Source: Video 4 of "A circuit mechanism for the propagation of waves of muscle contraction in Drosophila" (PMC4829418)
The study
The authors map and manipulate interneurons of the larval ventral nerve cord (VNC) to learn how muscle activity is coordinated between body segments during crawling. They use electron microscopy, recordings, calcium imaging and optogenetics.

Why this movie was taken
It tests the effect of switching on A27h, an interneuron repeated in each segment. A dissected (semi-intact) third-instar larva, 36G02-GAL4>UAS-ChR2(T159C), is filmed with its body wall in view. The driver labels A27h and a small number of other VNC cells; ChR2 is a blue-light-activated channel. "ATR+" on the title card means all-trans retinal, which ChR2 needs, was given. Light was applied locally to two segments; the methods describe a 488 nm laser aimed at a few VNC segments. The view is a single greyscale panel, with no fluorescent muscle marker mentioned. The methods give 30 frames/s for such recordings; playback is double speed. No scale bar or clock is visible in the frames supplied, and the body orientation is not stated.

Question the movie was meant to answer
What, if anything, do the body-wall muscles do when A27h neurons are locally illuminated, and where?

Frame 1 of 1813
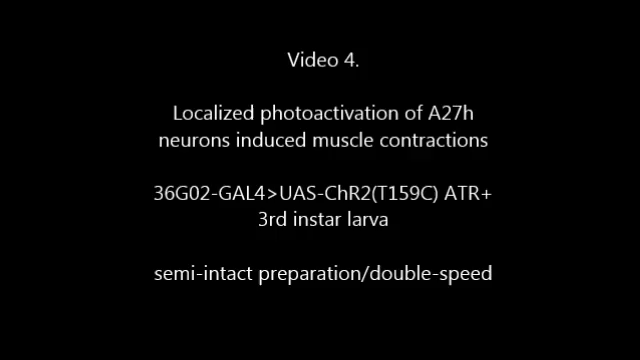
The larva crawls by passing a wave of contraction from one body segment to the next. In each segment, motor neurons in the ventral nerve cord send axons out to the body-wall muscles, where glutamate release depolarises the fibres and makes them shorten, and premotor interneurons set when those motor neurons fire. A27h, repeated in each segment, is one of these. Related work from this study describes it as an excitatory, cholinergic premotor cell, active in forward crawling, that also drives inhibitory GDL neurons in the next segment forward, which probably helps delay that neighbour's contraction.

The experiment asks whether A27h activity is enough to drive muscle. With retinal supplied, blue light should open ChR2, letting in cations and depolarising the expressing cells in the lit segments. If A27h excites local motor neurons, muscles there should shorten soon after light onset; a wider response could mean spread through the circuit. Because 36G02-GAL4 also labels a few other cells, A27h need not be the only source, and spontaneous waves could mimic a response.

This frame is only a title card, so the larva's resting state cannot yet be judged; "induced muscle contractions" is the authors' conclusion, still to be seen in the animal.

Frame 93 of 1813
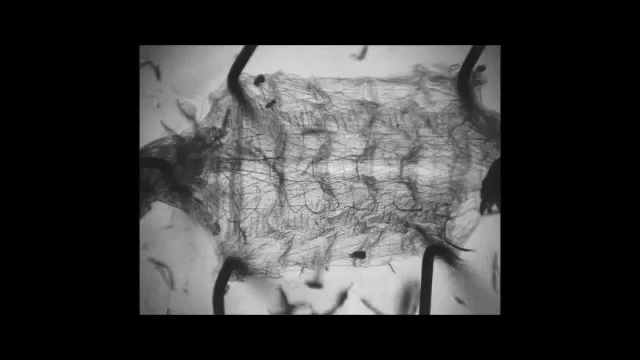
The larva's body wall now comes into view, opened and pinned flat, so its muscles can pull against the cuticle while the nerve cord still drives them. Four or five segments repeat along the body, each bounded by folded bands where longitudinal muscles probably anchor to the cuticle. These boundaries are fairly evenly spaced and no segment is conspicuously shorter than its neighbours, so there is no sign of a strong local contraction, although one still frame cannot exclude weak activity or resting tone.

The contrast is unlabelled absorption and scattering. The fine, dark branching tubes are probably air-filled tracheae supplying the muscles. Several thin strands run lengthwise from the dense tissue at the tapered end and may include segmental nerves. That end is probably the head, but I would not settle orientation from this alone.

Muscle shortening should show as neighbouring boundaries drawing together. No illumination is evident, so this serves only as a provisional baseline.

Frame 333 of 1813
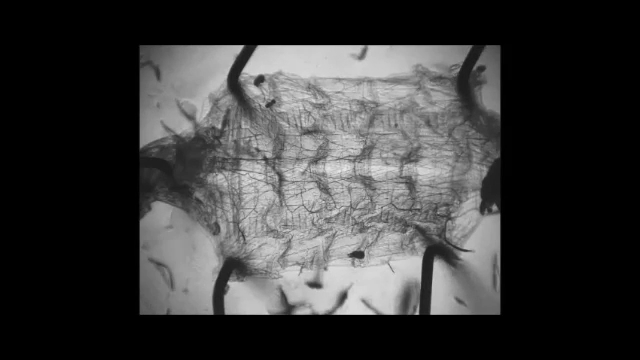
The segment nearest the nerve cord contracts twice, each time after light reaches the front of the cord, so these are the first light-paired responses. The wall is still until two tiny bright spots appear where the lengthwise strands leave the dense tissue, most likely the laser on the ventral nerve cord (177). Only slight creep follows at first. Then the wall ahead of the first clear boundary shortens with increasing speed, its tracheae bend, and the boundaries behind are drawn headward by up to about a fifth of a segment by the end of the pulse (201). Displacement falls off toward the tail, so those segments are probably being towed.

Once the light goes, the folds open quickly and then slowly, leaving only a small residue. A second pulse at the same place (237–261) pulls the same boundaries headward again, about half as far, and they recover again. Light came first both times, which favours ChR2-driven A27h exciting local motor neurons over spontaneous activity, though other labelled cells could contribute. The slow build-up may mean that few A27h cells are reached this far forward. No contraction travels from segment to segment. Headward motion under light at the tapered end also supports that end being the head.

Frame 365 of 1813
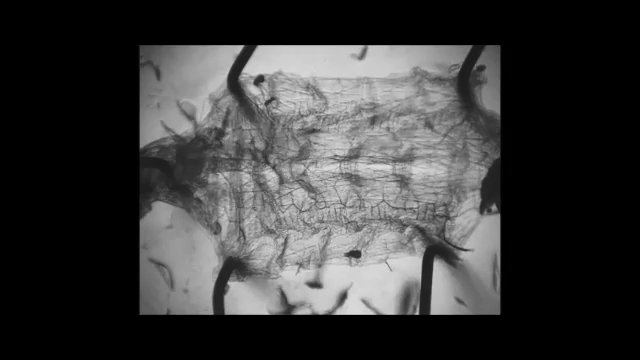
The segments nearest the nerve cord now contract far more strongly when light reaches it slightly farther tailward than in the first two pulses. Paired spots appear while the body wall is still at rest (337). Within eight frames the distance between the first two visible boundaries falls by about a third, and it is roughly halved by the end of the pulse (361), while the wall on the headward side folds. Farther back, the boundaries slide toward the shortened region but keep nearly their normal spacing, so those segments are probably being pulled passively, with the stretch taken up near the opposite end.

Shortening builds toward a plateau while the light stays on, and no wave travels on. Probably ChR2 keeps A27h depolarised, its acetylcholine release keeps local motor neurons firing, and muscle tension sums into a sustained contraction. The stronger response suggests that more A27h cells, or neuromeres serving more of the visible wall, are now lit. When the spots vanish (365), the boundaries have already recovered a large part of their displacement, so tension drops quickly, though the remaining folds fit slower muscle relaxation or lingering circuit activity. Other labelled cells could contribute, and without a no-retinal comparison the effect cannot be assigned to A27h alone.

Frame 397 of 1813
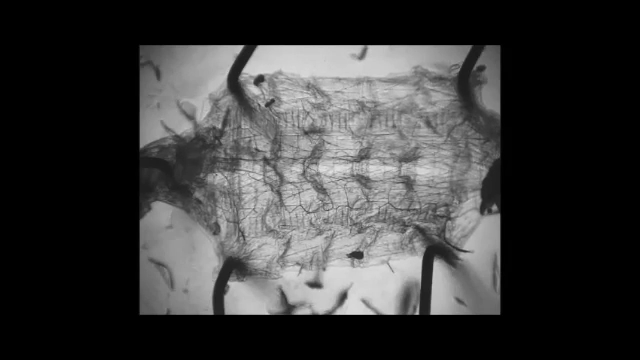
The headward segments are now relaxing, so the contraction is reversible and fades once the light is gone. Their folds open and the first two visible boundaries separate again. Most of the recovery comes in roughly the first third of the interval, then slows almost to a stop. With ChR2 closed, A27h and the motor neurons it excites have probably fallen back toward rest. The muscle fibres can then pump calcium back into the sarcoplasmic reticulum and release their cross-bridges. The fast-then-slow course fits elastic recoil, with the stretched tailward wall and cuticle pulling the slackened segments out.

Segments farther back slide tailward together, nearly keeping their spacing, which strengthens the view that they were only being pulled. No contraction passes into them, so neither the response nor its end sets off a crawling wave here. The remaining tension noted earlier was therefore mostly short-lived, though its decay alone cannot separate slow muscle relaxation from fading circuit activity.

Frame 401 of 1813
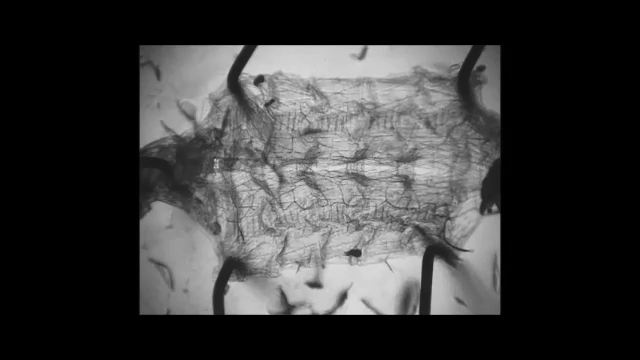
The segments nearest the nerve cord are contracting again as light returns to the same place on it, so the preparation can be driven repeatedly. Paired bright spots reappear at the cord, and within this brief interval the wall ahead of the first clear boundary creases obliquely while the second boundary is drawn headward, shortening the gap between them modestly. The curved fold across the midline at that second boundary opens, probably as new tension redistributes slack left from the last relaxation. Farther boundaries shift headward by progressively less and stay well spaced, as expected if they are being towed.

This is the fourth light-paired response and the second at this cord position, so chance spontaneous contraction is an unlikely explanation. The rapid start fits ChR2 depolarising A27h and recruiting local motor neurons within a short synaptic chain, although those cells are not seen and other labelled neurons could contribute. The shortening is still smaller than the earlier peak because it is only beginning, and no wave is yet travelling tailward.

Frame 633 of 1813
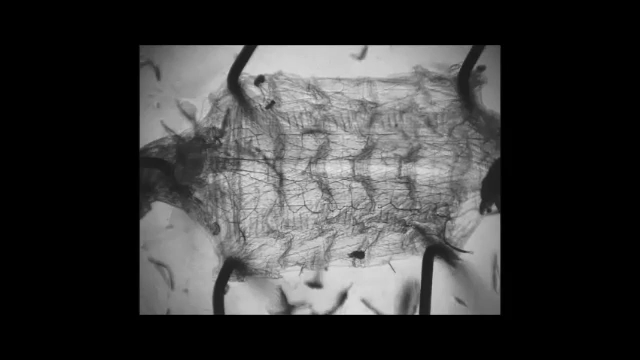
The contracting site moves from headward to middle segments as the light is re-aimed farther tailward on the cord. First the headward response keeps building while the cord stays lit, reaching about the strength of the previous one (421). It then recoils quickly and more slowly after the light goes.

Light returns a little farther tailward (489–509). Now the first two boundaries move tailward instead, the second by about a quarter of a segment, and the headward segments lengthen and flatten. The fourth boundary moves much less and the tail end slightly headward at first, so the wall is drawn together from both sides. The active muscle therefore probably lies in the middle segments, mainly around and between the third and fourth boundaries. The wall relaxes when the light ends. A second pulse at the same place (549–569) pulls the second boundary tailward again, somewhat less, and the wall is back near rest by the end.

The tailward pull is thus light-paired and repeated. Probably A27h in a more posterior neuromere now excites that neuromere's motor neurons, though other labelled cells may help. No contraction passes on to other segments after either pulse.

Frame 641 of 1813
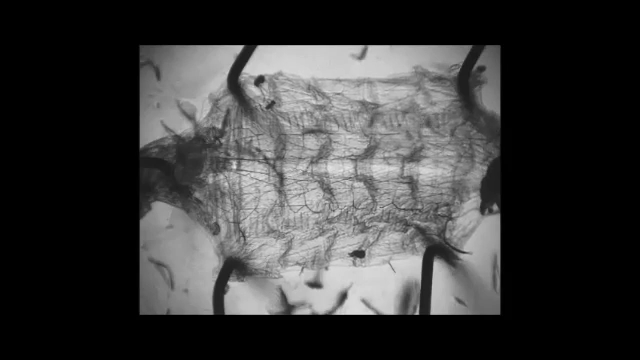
Tailward body-wall muscles now begin to contract as light reaches a still more posterior part of the cord. The body wall is still before the bright spot appears. With the spot on, the fourth boundary moves tailward most, the third nearly as much, the second about half as far, and the first hardly at all. The gap between the fourth boundary and the tail-end folds narrows slightly while the segments ahead stretch a little, so the shortening is probably in the most tailward visible segment, with its neighbours being towed.

Light at the front of the cord pulled the boundaries headward and light a little farther back gathered the middle segments, so the contracting site keeps shifting tailward with the light. This fits the nerve cord's known segmental map, in which each neuromere's motor neurons mainly serve their own segment. Probably ChR2 depolarises posterior A27h cells, which excite local motor neurons, though other labelled cells may contribute. The movement is small and just starting, and shows no travelling wave.

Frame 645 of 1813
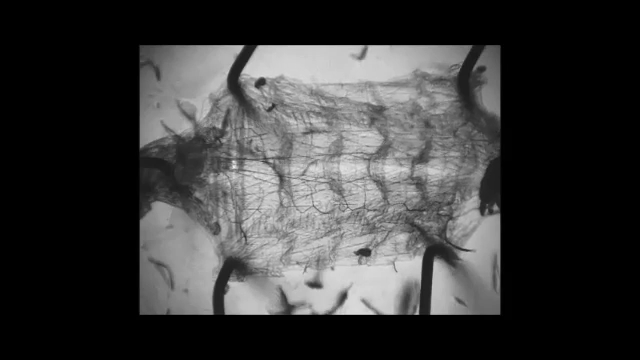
The tailward segments now contract strongly while light stays on the posterior cord, turning the slight pull of a moment ago into a clear response within a fraction of a second. The second, third and fourth boundaries all move tailward. The space between the fourth boundary and the tail-end folds shortens most, and the gap between the third and fourth narrows slightly, so the active muscle probably spans the last visible segment and part of the one ahead. The second-to-third gap is nearly unchanged, as expected if that segment is carried along. The first-to-second gap widens, so the relaxed anterior wall takes up the stretch.

The rapid build-up fits ChR2 holding posterior A27h depolarised, with local motor neurons firing repeatedly and muscle tension summating, though other labelled cells may contribute. Aiming light at a different part of the cord has shifted the contraction, which supports segmentally local output. No wave is passing headward yet.

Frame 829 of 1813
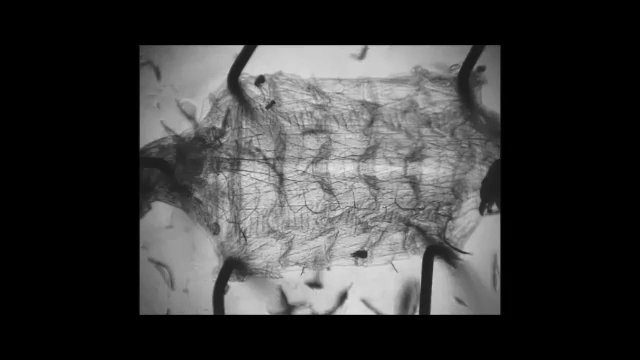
The tailward segments contract further, relax most of the way, contract again when the posterior cord is relit, then let go more fully. The first pull keeps growing for about another dozen frames while the light stays on, reaching somewhat more than a third of a segment at the third boundary (657). After the light ends the third and fourth boundaries move headward, quickly and then slowly, recovering roughly three-quarters of that distance at the third. A bright spot then reappears at the cord with the wall still nearly steady (701), and both boundaries are pulled tailward again about as far as before. A second light-first, same-direction response supports posterior neurons driving mainly posterior muscle.

With the spot gone, the boundaries again return headward quickly, then ever more slowly. The space behind the fourth boundary and the third-to-fourth gap lengthen, while the stretched first-to-second gap shortens. This fits motor neurons falling silent as ChR2 closes, muscle calcium being cleared, and the stretched anterior wall recoiling elastically. The first recovery was incomplete partly because it was still under way when the next pulse came, so it need not mean lasting circuit activity. No wave is seen passing headward.

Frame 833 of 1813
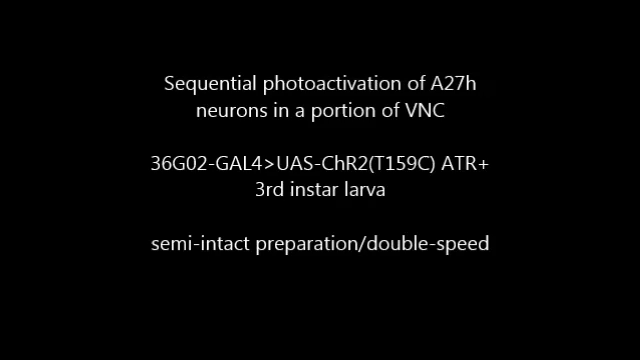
The body wall is last seen relaxed after its posterior response. A title card now replaces the larva, so no muscle activity can be judged, and whether the same animal follows is not stated.

The next test activates A27h "sequentially" in part of the cord. During forward crawling, neighbouring neuromeres fire in turn from tail to head. If each neuromere's A27h mainly excites its own motor neurons, as the earlier light positions suggest, the contracting site should shift with the light. If one lit region could launch a wave, contraction should instead run ahead of it or continue after it goes off. Related work shows A27h also recruits inhibitory GDL in the next segment forward (PMC5907184), which could oppose such spread.

A contraction that follows the light would show local drive in an imposed order, but not self-propagation. Retinal is again present, so this is not the missing no-retinal control.

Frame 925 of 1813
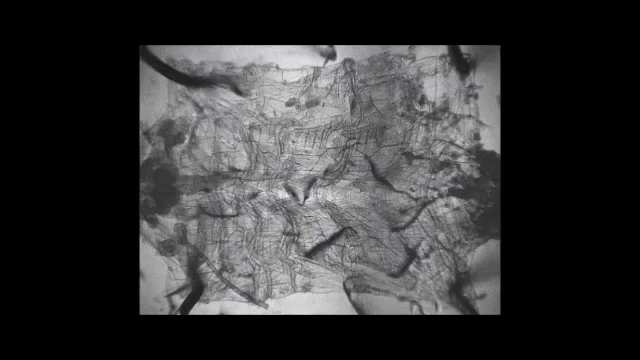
A new view, probably of a different larva, puts much of the motor system in sight: the central nervous system lies intact on an opened, pinned body wall, so commands from the cord can still reach the muscles. Two rounded, dense masses side by side are most likely the brain lobes, and the tapering band behind them the ventral nerve cord, with fine strands, probably segmental nerves, running on toward the tail. This gives a firmer head-to-tail axis than the earlier animal did.

Segment boundaries lie closer together just behind the cord than farther tailward, where the wall is flatter. That could be resting tone, uneven pinning or a contraction under way, and a single view of the wall cannot separate them. No light spot is visible on the cord, so I would take this as a provisional baseline. The test is whether shortening shifts between segments as the light steps along the cord.

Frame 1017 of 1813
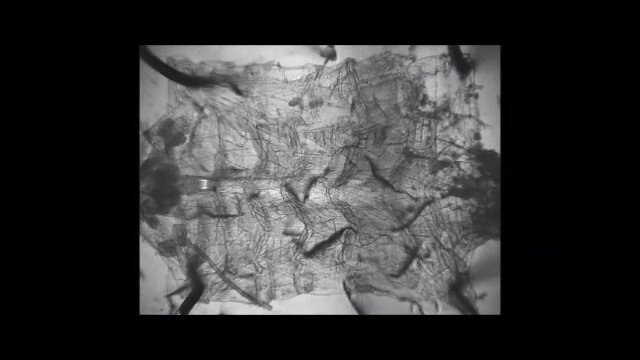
The tailward muscles contract as light reaches what looks like the posterior part of the cord. The wall first holds still through most of the interval, so the crowded boundaries behind the cord reflect resting posture or pinning rather than a contraction under way. When a bright spot appears near the tailward end of the dense cord, the wall has barely begun to move. While it stays lit, the nearer boundaries slide tailward, and the segment just behind the brain lobes stretches. Mid-body folds rearrange and crowd, so the pulling muscle probably lies in the middle to tailward segments, though its exact limits are hard to see.

This repeats, probably in another animal, the tailward pull from posterior light. ChR2 probably depolarises posterior A27h, which excites local motor neurons, though other labelled cells may help. A posterior start would suit the tail-to-head order of forward crawling, but the spot has not visibly stepped along the cord, and no wave has run headward.

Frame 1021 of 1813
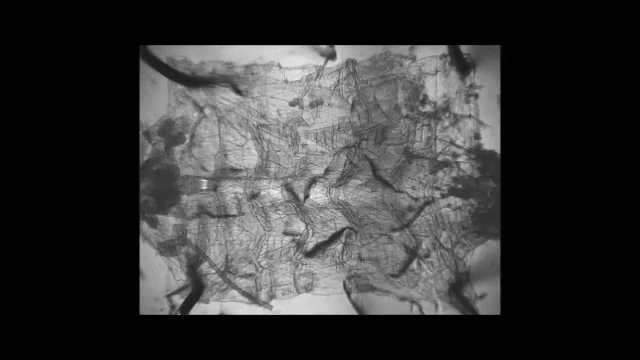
The middle segments hold their light-evoked contraction and tighten only slightly, so the response is close to its plateau. The spot stays at the same place on the posterior cord. The boundary just headward of the V-shaped midline fold edges tailward, while that fold and the deep creases behind it almost hold position. The gap between boundary and fold narrows a little, which points to slight further shortening there, though towing by muscle farther back could look similar.

Sustained tension under steady light fits ChR2 keeping A27h depolarised and local motor neurons firing, with fibre force near its maximum or balanced by stretched anterior wall; other labelled cells may contribute. The contraction has neither relaxed nor passed headward while the light stays put. That leans toward local drive over a self-propagating wave, but the interval is only a fraction of a second, and the spot must move before the sequence can be tested.

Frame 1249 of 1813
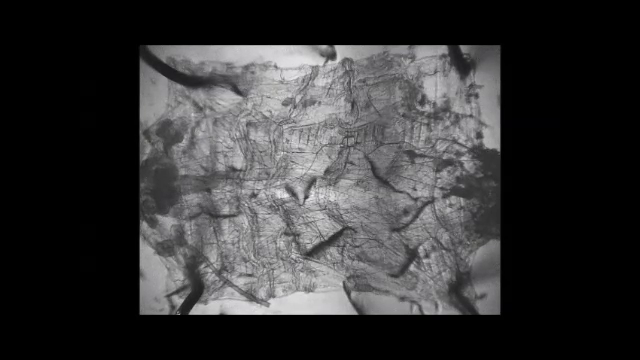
The contraction leaves the middle-to-tailward segments and passes to anterior ones as light steps headward along the cord. The pull first tightens a little more while the light is still posterior. As the spot then moves toward the brain lobes in several small steps, the most tailward wall lengthens first, the middle next, and the tissue around the V-shaped fold last, so relaxation runs tail to head in step with the light. The boundaries ahead of the fold slide headward over many frames while the fold itself barely moves, and the stretched wall behind the brain shortens.

With light on the anterior cord, the boundaries pass beyond their resting position by roughly a third of their earlier tailward shift, and the wall just behind the brain becomes shorter than at rest. Elastic recoil would not readily overshoot like this, so anterior muscle is probably contracting. Probably posterior A27h cells fall silent as the light passes and more anterior ones recruit their own motor neurons. At the last, most headward light position the boundaries begin drifting back toward rest, and they are nearly there when the light is gone, as if few A27h cells remain in the beam or the response fades. No contraction is seen continuing beyond the light, which fits local drive rather than a self-sustaining wave.

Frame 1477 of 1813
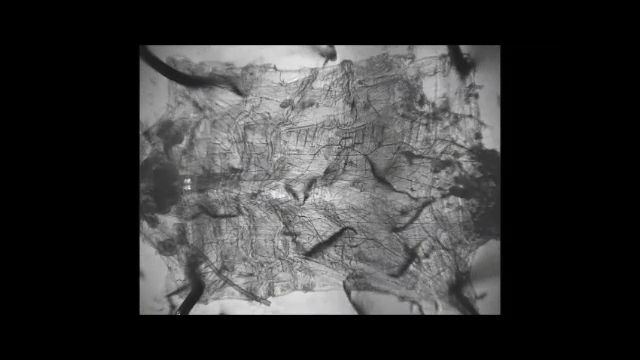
The middle-to-tailward segments contract again under posterior light, then release as light moves toward the brain, so the moving-light response repeats. The spot reappears on the posterior cord with the wall still at rest (1269). Within a few frames both boundaries ahead of the V-shaped fold are drawn tailward and the wall behind the brain is stretched, a little farther than in the previous cycle. As the spot starts headward, the most tailward wall gives way first and the boundary nearer the fold loosens before the one ahead. Both then shift headward over many frames, while the fold stays almost fixed and its neighbouring tissue lengthens.

Probably ChR2 drives posterior A27h and its local motor neurons, then more anterior ones, though other labelled cells may contribute. The boundaries end slightly headward of their position before this pulse, with light still on the anterior cord and the wall just behind the brain shortened. Recoil alone would not readily carry them past that resting posture, so active anterior shortening is again likelier. The release is gradual and paced by the steps of the light, and no contraction visibly outruns it, which favours local drive in an imposed order in this cycle.

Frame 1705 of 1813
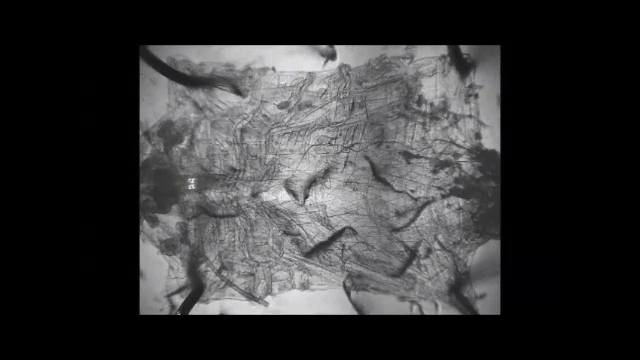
A contraction sweeps from tailward to anterior segments much faster than the light moves, so this cycle looks like a travelling wave rather than a light-paced handover. At first the anterior pull of the previous cycle eases as the light reaches the front of the cord and goes off. When the spot returns to the posterior cord (1545), the boundaries slide tailward, the wall behind the brain stretches and creases crowd behind the V-shaped fold, in the strongest pull this larva has shown.

As the light takes a single small step headward, the most tailward wall lets go and a dense, crowded band of wall runs forward past the fold to the segments behind the brain (about 1617–1657). The fastest headward motion appears behind the fold first and reaches the anterior boundaries some twenty frames later. That orderly tail-to-head passage resembles the waves in the companion Video 7 and fits poorly with a purely mechanical tug-of-war tipping all at once.

Probably lit posterior A27h cells added to activity already building in the cord, and the crawling circuit then carried excitation forward itself. A spontaneous wave coinciding with the step cannot be excluded from one event. The boundaries end clearly headward of where the last cycle left them, so anterior muscles are probably shortened, now with the light catching up behind them.

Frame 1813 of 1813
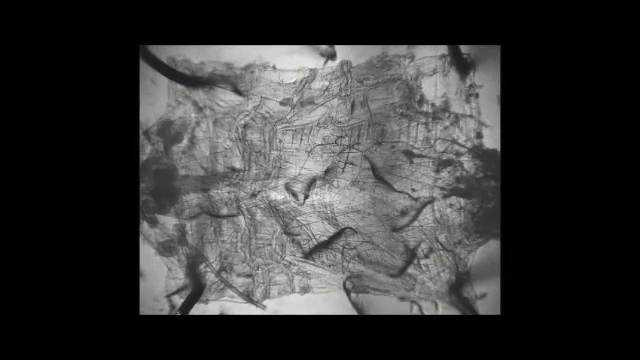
The anterior segments begin to let go as the light reaches its most headward position and then leaves the cord, which supports the earlier inference that they were actively shortened. The boundaries barely change while the spot takes its last small steps toward the brain lobes. They then drift modestly tailward, starting before the light is gone and continuing as it dims and disappears. The V-shaped fold stays nearly fixed, so the wall behind the brain lengthens while the tissue ahead of the fold shortens slightly.

Recoil from the posterior pull would carry the boundaries headward, so this reversal fits falling anterior tension better. Probably A27h neurons fall below threshold as the light passes beyond them, their motor neurons stop and muscle calcium is cleared; fatigue or ChR2 desensitisation could explain the early start. The anterior shortening, which the preceding sweep had reached before the light did, therefore lasted while the anterior cord was lit, so light on anterior A27h may have held it. No further wave follows the light's end. Without a no-retinal control A27h is not shown to be the sole source.

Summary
In the larval nerve cord, segmentally repeated A27h interneurons, known from related work to be excitatory premotor cells (PMC5907184), probably drive local motor neurons, whose firing shortens body-wall muscle. Times are frame numbers, because the file's playback rate is not given.

In the first larva, light was given twice at each of four cord positions, stepping tailward. Light at the front of the cord shortened the most headward wall modestly (177–201, 237–261). A little farther back it roughly halved the first visible inter-boundary gap by the end of the pulse (337–361, repeated 401–421). The next position gathered the middle segments (489–509, 549–569), and the last contracted the tailward segments (from 641, and 701–717). Each response built up under light and relaxed after it. Inactive segments were mainly towed or stretched.

After a title card (833), a second view, probably another larva, was lit in three tail-to-head sequences. Posterior light pulled the middle-to-tailward segments tailward each time (989, 1269, 1545). In the first two cycles the pull passed headward gradually with the light. In the third, contraction swept forward (1617–1657) while the light took one small step. The anterior wall then relaxed as the light left (by 1813).

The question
Largely answered. Local illumination makes body-wall muscles contract, and the site follows the part of the cord that is lit. All eight pulses in the first larva were followed by contraction that began with or just after the light and reversed once it ended, so chance spontaneous contraction is unlikely. Stepping the light headward shifted the contraction headward, and the boundaries passed beyond their resting position (by 1189), which elastic recoil alone explains poorly.

Three things stay open. No no-retinal control is shown, the driver labels other cells, and boundaries move passively, so exact segment limits are uncertain.

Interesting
First, none of the eight stationary pulses launched a visible wave. Inhibition through GDL might block spread, or A27h may need other inputs to propagate activity; cutting and pinning could also suppress waves. I am fairly sure of the observation, less of the cause. Silence GDL during local stimulation while imaging motor neuron calcium.

Second, the third sequence in the second larva produced a fast tail-to-head sweep that outran the light and resembled the crawling waves of the companion Video 7. The stepping light may have released a self-propagating wave, or a spontaneous one may have coincided with it. I am fairly sure of the sweep, unsure of its trigger, because it happened once in three cycles. Repeat many sequences, halt the light mid-way, and test whether the wave continues and is locked to a step.

Third, anterior tension fell before the light left its most headward position (1205–1237, before 1793). The beam may have passed beyond the A27h cells that drive visible muscle, or the response may fatigue. My confidence in the cause is low. Hold the light still at each anterior position and compare the decay.

